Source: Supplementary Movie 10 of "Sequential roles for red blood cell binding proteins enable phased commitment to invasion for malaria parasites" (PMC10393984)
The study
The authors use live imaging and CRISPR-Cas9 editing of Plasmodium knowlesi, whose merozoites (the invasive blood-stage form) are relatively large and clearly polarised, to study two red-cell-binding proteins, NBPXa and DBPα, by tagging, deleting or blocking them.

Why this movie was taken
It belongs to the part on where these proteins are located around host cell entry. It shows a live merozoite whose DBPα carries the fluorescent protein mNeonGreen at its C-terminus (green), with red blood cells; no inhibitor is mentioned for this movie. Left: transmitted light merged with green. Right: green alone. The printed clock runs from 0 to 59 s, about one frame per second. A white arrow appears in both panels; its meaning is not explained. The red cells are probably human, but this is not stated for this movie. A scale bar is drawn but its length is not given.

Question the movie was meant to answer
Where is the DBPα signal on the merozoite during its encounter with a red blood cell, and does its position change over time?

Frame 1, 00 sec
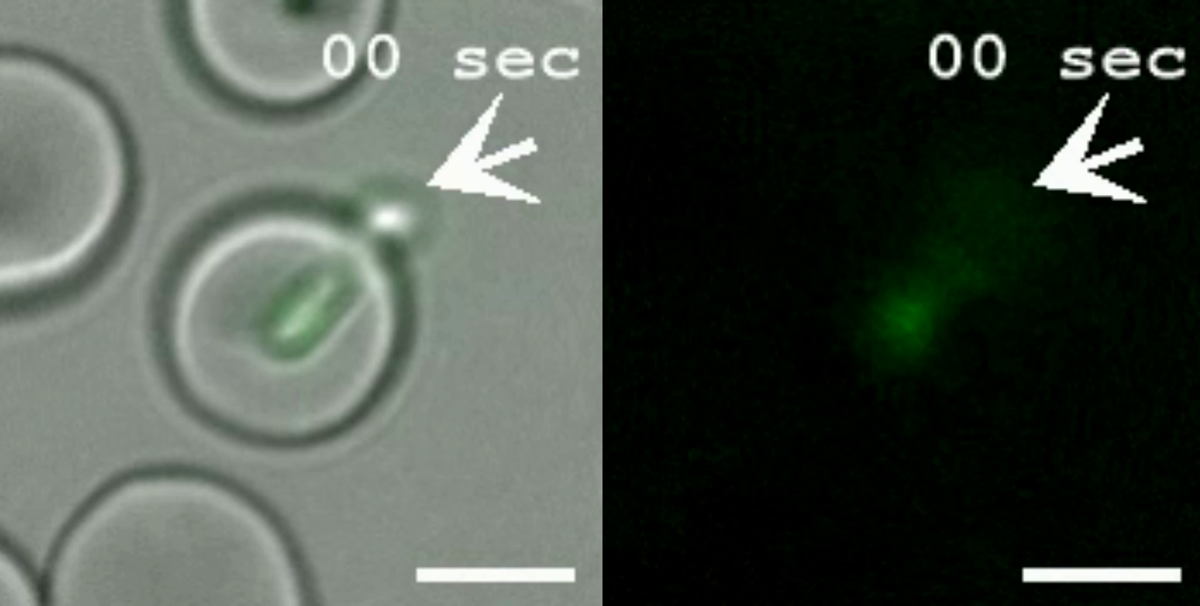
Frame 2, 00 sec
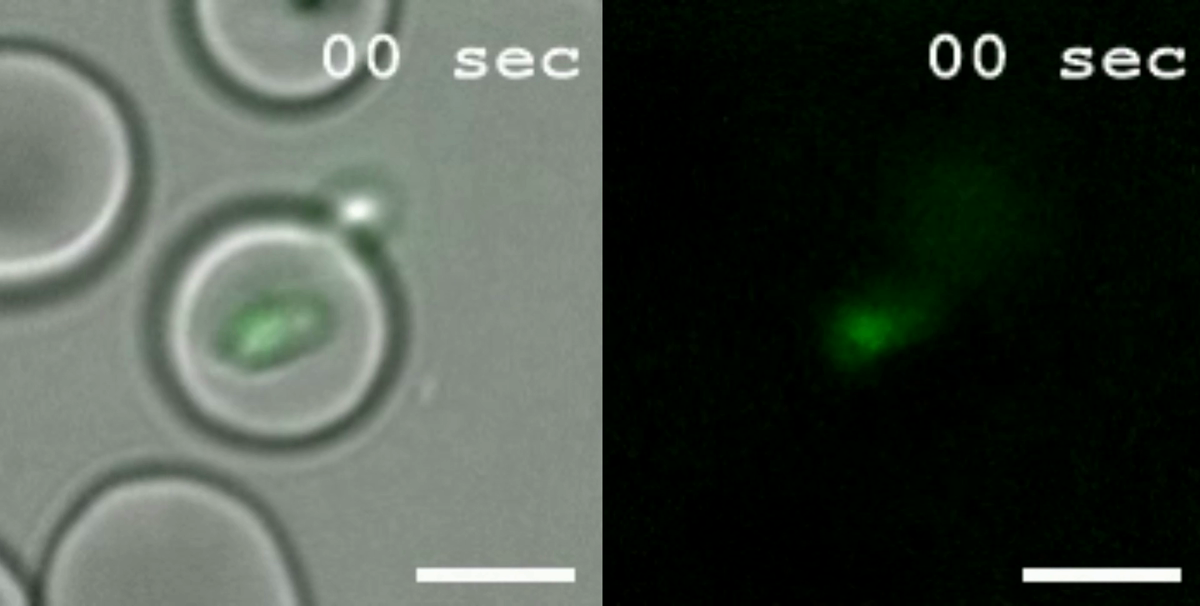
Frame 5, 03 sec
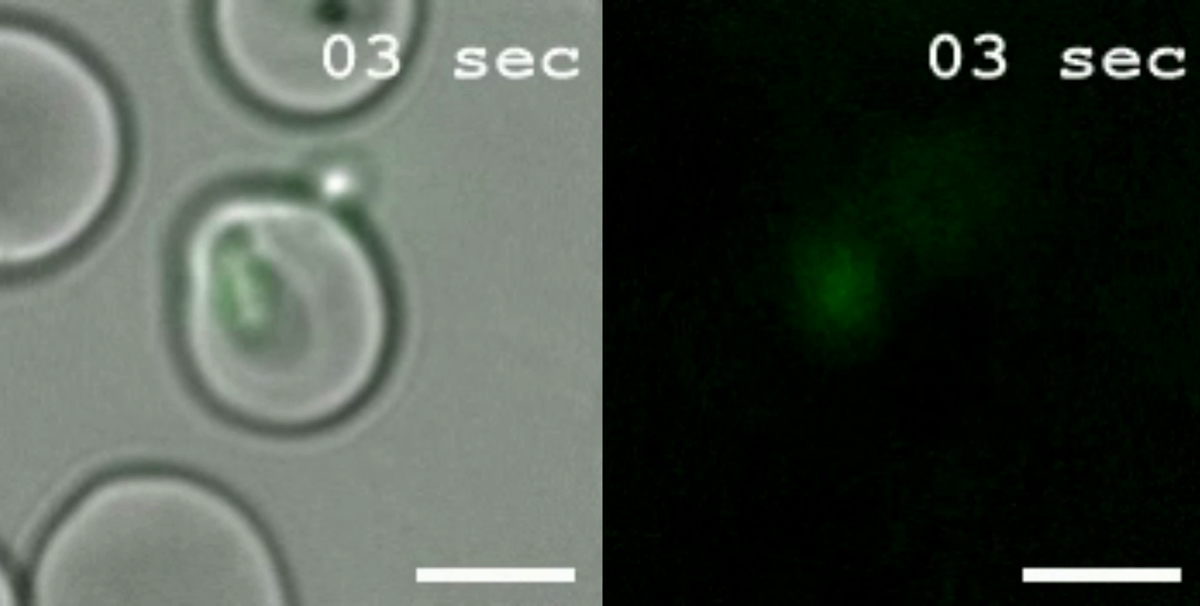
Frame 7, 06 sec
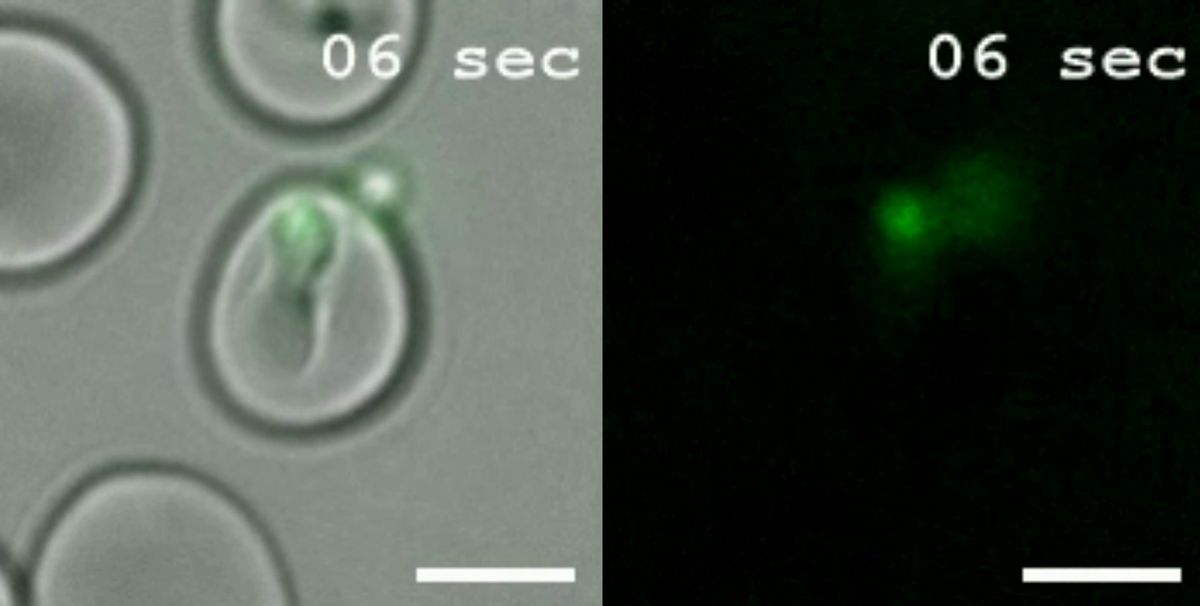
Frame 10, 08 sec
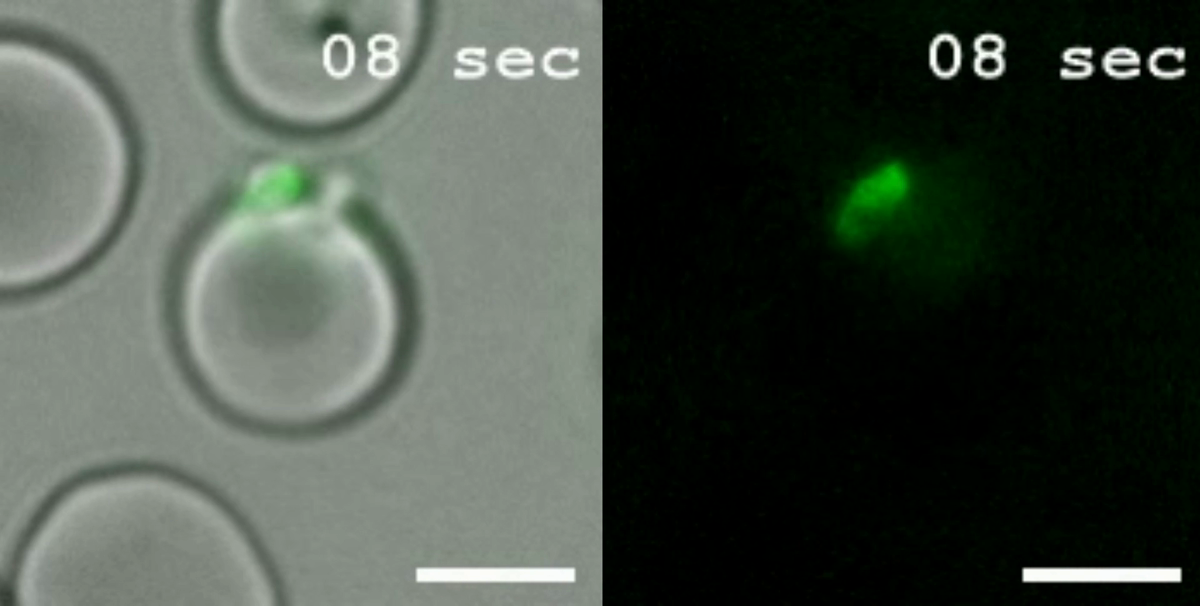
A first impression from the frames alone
The arrowed merozoite may turn its DBPα-rich end from outward-facing to host-facing just before it probably enters. Seen: from 0 to about 4 s the blurred DBPα haze lies at or slightly outside the refractile knob. From 07 s a stronger patch lies on the knob's host-facing side, about a micrometre deeper by eye (assuming a 7 µm red cell), and it stays there at 08-10 s while the knob keeps its place on the rim. Known: merozoites must turn the apical end onto the membrane before a junction forms. Inference: the parasite was attached sideways or rear-first and reoriented between 04 and 07 s, so the movie may catch reorientation with DBPα as the polarity marker. The notes treat it only as already apex-down at 07 s. The early haze is out of focus, so tilt or lateral blur could produce the apparent shift.

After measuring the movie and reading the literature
Parasite entering red cell, no proven turn
In one movie, the arrowed malaria parasite's green signal drifts inward relative to its bright outer tip, but the early signal is too blurred to show that it ever faced outward, and the drift is better explained by a parasite already sinking into the red cell while coming into focus.

A merozoite must place its apical end on the red cell before entering. The first reader proposed that the arrowed merozoite turned its DBPa-rich end from outward to host-facing between 4 and 7 s. I find an inward drift, but no demonstrated reversal. This is one merozoite in one movie.

The key weakness comes first. In 0-3 s the haze is 1.6-2.4 um wide. When I blurred the real host-side signal of three sharp frames to that width and refitted, all three moved outward, two past the knob. The test is crude, but it shows that an apparently central or outward early haze is what defocus beside another merozoite can produce. An idealised simulation had looked reassuring; I no longer rely on it for precision.

Two merozoites share the red cell: the knob on the rim, and a glider that deforms the cell and passes the knob at 7-10 s. Fitted separately, the haze lies on the host side of the knob in 12 of 13 frames; the exception, +1 px, became -8 px on refitting. The mean offset is 0.2 um at 0-3 s, 0.7 um at 4-8 s and 1.3 um at 9-11 s, assuming a 5 um bar. The shift is present by 4 s and goes on beyond 7 s. It also follows blur (rho 0.86), so movement and refocusing cannot be separated. The patch grows 'stronger' mainly by focus: fitted light varies by 19% while its peak varies eightfold.

Entry is the better account. The knob shrinks overall, though not steadily. Green lies inside the rim by 9-11 s, and an internal body with two dots is seen from about 23 s. In movie 1 a similar knob appears only after the pivot and fades over about 15 s. In movie 9 green lies on the host side of a standing knob, with NBPXa as the label. None of four other movies shows a flip.

The paper reports an apex pinned before a 3 s pivot, then about 18 s of internalisation. Counting back places the end of the pivot near 0-7 s, so a last tilt inside this window is possible (about 17%). That is inference. Seen is the drift; its cause is untested, as is early orientation, without a z-stack or second marker. DBPa also lies at the widest part and rear tip, so its blurred centre is a weak marker of polarity. The paper uses this movie only for the double dot from 23 s. Nothing here goes beyond the described pivot and entry.

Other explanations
1. End of the ordinary apex-pinned pivot or a tilt, 0-4 s: about 17%. For: internalisation timing allows it; mean offset changes from -0.2 to -0.7 um; knob slightly longer in frames 1-2 (SD 5.9/3.9, 5.6/4.0 px). Against: knob shape changes little from 4 to 7 s, no lengthwise body is seen.
2. Focus, blur or capture delay producing the whole early shift without the parasite moving: about 6% as sole cause, probably a contributor. For: offset tracks blur (rho 0.86) and blurred real frames shift outward in 3 of 3; the cell moves up to about 20 px per frame and the channels have 100 ms exposures. Against: signal is inside the rim in later frames 11-13.
3. True rear-first to apex-first flip: about 2%. For: not excluded by the blurred frames. Against: 12 of 13 offsets host-side; the tested bias is outward, so true early positions are if anything more host-side; paper finds the apex already pinned before reorientation.
4. Contamination by the second merozoite passing at 7-10 s: affects frames 9-11 and may affect all early fits.

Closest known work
Nearest, opened: PMC10393984 (source): same pivot then entry; differs in not tracking DBPa at 0-10 s. What is left as new: only an inward offset trace in 1 merozoite, which adds no new mechanism.
PMC7269671 (opened, passages): simulated merozoite alignment; no live DBPa. PMC6033891 (opened, passages): P. knowlesi RON2 ring moves to the rear during entry, fixed cells. PMC8321122 (not opened; search abstract only): P. falciparum complex needed for reorientation.

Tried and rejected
Taking the idealised simulation as proof that an outward haze would be detected: withdrawn after the real-frame blur test biased outward in 3 of 3. Panel misregistration as the main cause: small in most sharp frames, imprecise in blurred ones. Knob axis angle as evidence of turning: knob nearly round, angles jump. Automatic bright-spot picking in movie 9 jumped between knob and rim, so judged by eye. Two scripts failed and were rerun.

